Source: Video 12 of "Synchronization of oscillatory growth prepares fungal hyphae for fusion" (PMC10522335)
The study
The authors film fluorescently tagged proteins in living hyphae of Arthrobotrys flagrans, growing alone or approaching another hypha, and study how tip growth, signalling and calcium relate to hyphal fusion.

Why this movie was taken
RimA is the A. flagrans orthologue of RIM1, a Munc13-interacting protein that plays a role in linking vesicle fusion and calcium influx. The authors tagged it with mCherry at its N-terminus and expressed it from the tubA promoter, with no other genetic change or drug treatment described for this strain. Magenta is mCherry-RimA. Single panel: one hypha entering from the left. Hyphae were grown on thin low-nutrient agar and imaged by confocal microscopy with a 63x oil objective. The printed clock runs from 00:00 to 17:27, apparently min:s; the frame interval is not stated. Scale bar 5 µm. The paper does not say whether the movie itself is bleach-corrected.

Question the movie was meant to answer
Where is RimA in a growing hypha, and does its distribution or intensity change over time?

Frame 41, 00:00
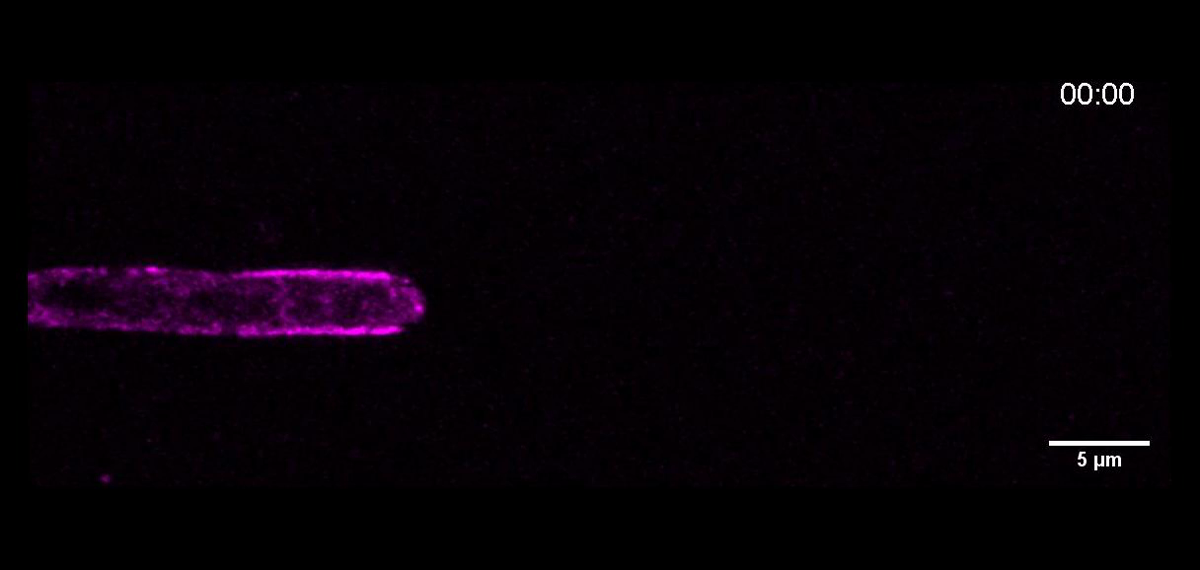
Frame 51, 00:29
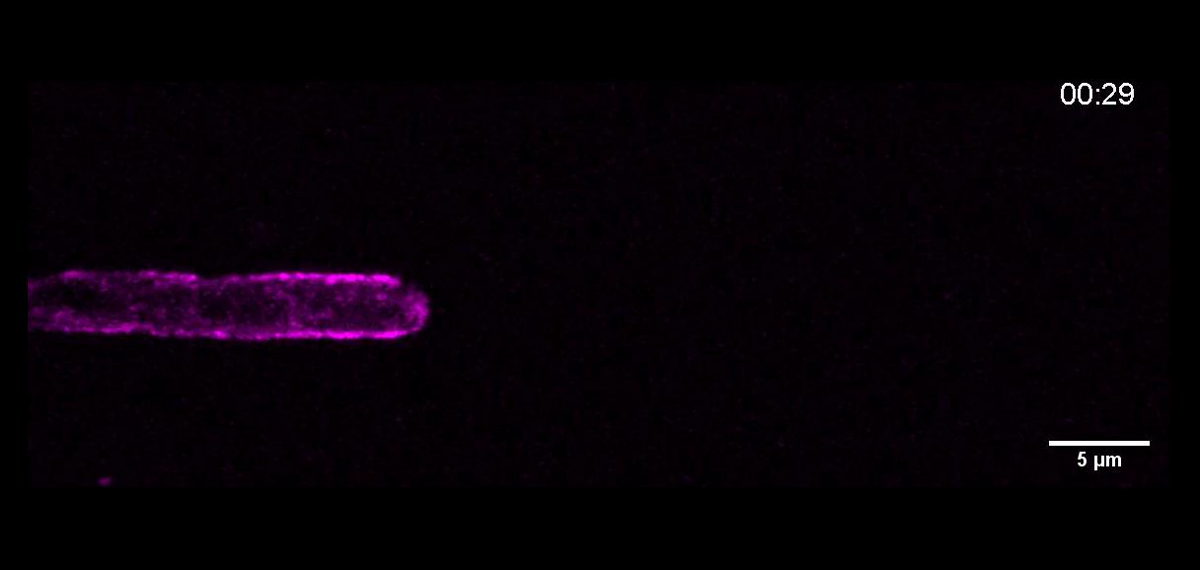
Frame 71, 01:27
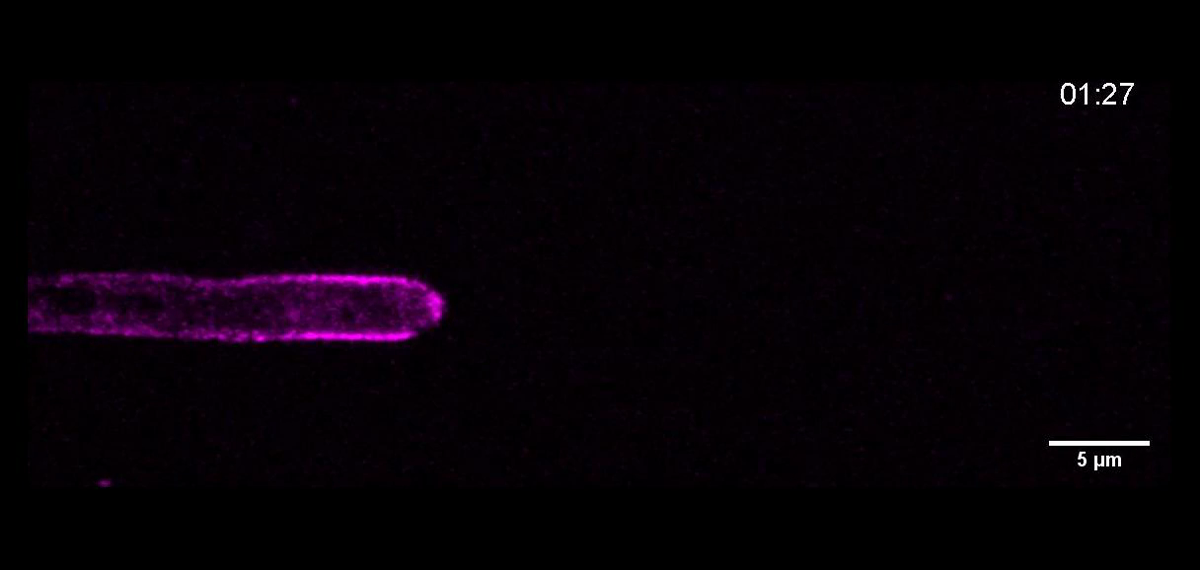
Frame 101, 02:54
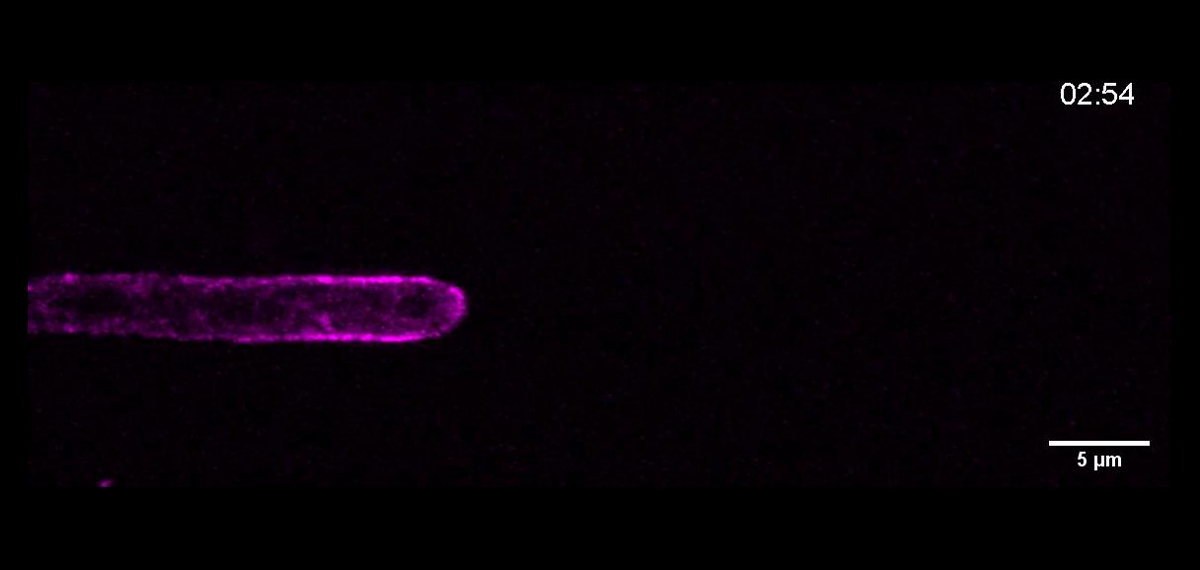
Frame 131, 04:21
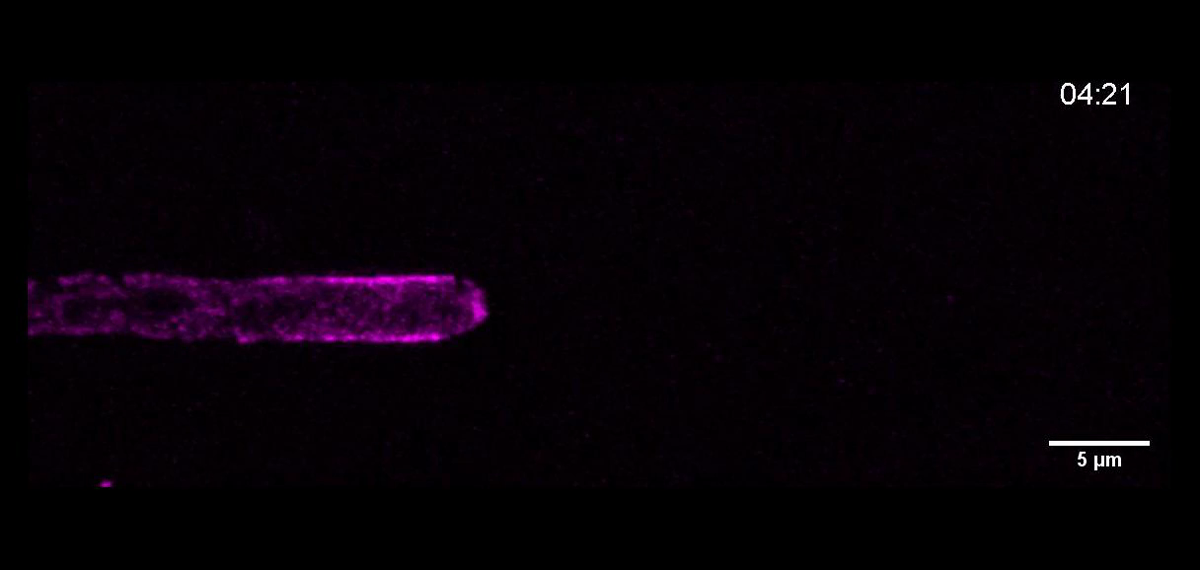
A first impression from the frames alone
A RIM orthologue forms a subapical collar that stays with the tip and is replaced as the hypha grows. A protein expected at release sites would be predicted mainly at the apex, yet its most stable pool is on the flanks behind the dome. The tip grew about 12.5 µm, so the final collar lies on cortex built during the movie, while its original site faded to the level of old cortex. The front edge sometimes advances further than the tip, which favours local addition over carriage. Endocytic collars in other filamentous fungi also lie subapically, so RimA could mark endocytosis, calcium-channel domains, or a second zone of secretion that reinforces the side wall. Driving RimA from the tubA promoter could exaggerate the collar.

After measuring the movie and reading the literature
A tip-following sleeve of RimA behind the apex
In the one growing fungal thread filmed, a protein related to a nerve-cell release factor is most concentrated in a sleeve along the side walls a few micrometres behind the tip, and the sleeve keeps its place behind the tip while newly built wall lights up and older wall dims.

What cannot be tested comes first: there is one RimA hypha, expressed from a foreign promoter, with no FRAP and no ER, actin or calcium-channel marker. The pattern and its turnover can be measured here; its identity cannot.

A hypha adds surface at its apex, so a zone that stays a fixed distance behind the tip must be dragged forward or rebuilt on each new stretch of side wall. mCherry-RimA forms such a zone. Signal is moderate at the apex, dips at 1.5-2 µm, is highest at 3.5-6 µm and declines gradually to old-cortex level further back. The apex is dimmer than the sleeve in 37 of 37 images, and the sleeve is at least 1.8 times old cortex in 37 of 37, although overall brightness halves.

The tip advanced 12.6 µm. Eight of eight positions in the initial sleeve ended at or below old-cortex level, with noisy timing. Five of six positions on wall built during the movie reached sleeve level; one did not. Pooled, new wall rises from about 0.4 to 1.0 of sleeve level by 3-4 µm behind the tip and falls to 0.57 by 10-12 µm. These are same-frame ratios, and the sleeve is present in the first image, so bleaching alone does not explain it. Fine texture stays in place rather than moving with the tip over 29 seconds, but three longer lags are inconclusive. Local exchange is likely, not proven. The remark that the front outruns the tip was not confirmed.

mCherry-ChsB from the same promoter has no sleeve in two of two movies. GFP-SofT does have a flank rim, though one that is highest near the tip, so a rim as such is not unique. RimA inside the cortex is also raised in the sleeve zone, so the pattern is not purely cortical.

Subapical collars are familiar. The nearest in geometry is the coronin collar of Neurospora, 8-9 µm wide at constant distance; it consists of patches and spares the apex. The nearest in appearance is polarised cortical ER in A. nidulans, also excluded from the dome. RimA's near-continuous rim and internal network lean towards a membrane zone; its apical crescent argues against plain ER. Merged actin patches remain possible. A calcium-channel or secretion domain has no direct support.

The authors say only that RimA is at the tip without noticeable oscillations. Figure 5-figure supplement 3d shows the sleeve without comment, and its axial kymograph misses flank turnover. What is left as new is modest: a RIM orthologue in a known kind of zone, with its turnover measured in one hypha.

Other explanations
1. Endocytic collar, about 30%. For: N. crassa coronin forms a collar 8-9 µm wide, about 4 µm behind the apex, at constant distance, near RimA's geometry; N. crassa fimbrin collars are defined at 1.5-3.5 µm. Against: those are discrete patches; RimA looks nearly continuous, with an apical crescent and internal network. At this resolution and 29 s sampling, dense patches could merge into a rim. Video 9 shows scattered Lifeact patches but in fusing hyphae, so it is not a matched test.
2. Calcium-channel or second secretion domain, about 12%. For: the RIM1 name and proposed role only. Against: ChsB shows no flank signal in 2 of 2 movies; calcium and secretion were not imaged with RimA.
3. Overexpression overflow, about 10% as sole cause, possible contributor. For: tubA promoter. Against: ChsB under that promoter stays apical, but it is a different protein, so this is weak.
4. Optical edge or focus artefact, under 3%. Against: old cortex has the same edge-on geometry and is about half as bright; both flanks agree.
5. Bleaching alone, under 3%. Against: the sleeve is already 2.45 times old cortex in the first image and new cortex brightens to sleeve level.

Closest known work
Nearest by geometry: PMC3365027 (opened by passages), coronin collar 8-9 µm wide, about 4 µm behind the apex, constant distance. Same: position and tip-following. Differs: actin patches, absent from apex.
Nearest by appearance: PMC3691152 (opened by passages), A. nidulans cortical ER polarised behind the dome. Same: subapical cortical zone plus internal network. Differs: Sec63, no apical crescent, not a RIM orthologue.
PMC10522335 (source, opened): publishes the still image, localisation given as tip.
PMC12387980 (opened by passages): fimbrin collar ontogeny. PMC12925633 (opened by passages): ER-PM contact proteins and AP-2 collar 2-3 µm from the tip. PMC4154660 (opened by passages): PRO40 interactome, no match for RIM1 by name. PMC3731230 (opened by passages): cited for Syt1, no syt1 match in the text available.
PMC3697460 and PMC11237632: openings only.
Left as new: that a RIM1 orthologue forms such a sleeve, and the measured gain and loss on the flanks, in one hypha.

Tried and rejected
Fixed-thickness column bands blurred rim and cytoplasm; the summed flank/core ratio showed no clear sleeve and mainly followed dark organelles, so outline profiles replaced it. Broad texture correlation gave ambiguous lags (one of six sleeve lags shifted 0.35 µm forward, still below the tip's shift of about 1.06 µm); a band-passed version with mirror-shift control is informative only at 29 s. Per-frame box fits were too noisy for edge-speed claims. No apical period found. Searches for a fungal RIM1, Syt1 or tricalbin hyphal sleeve found none.

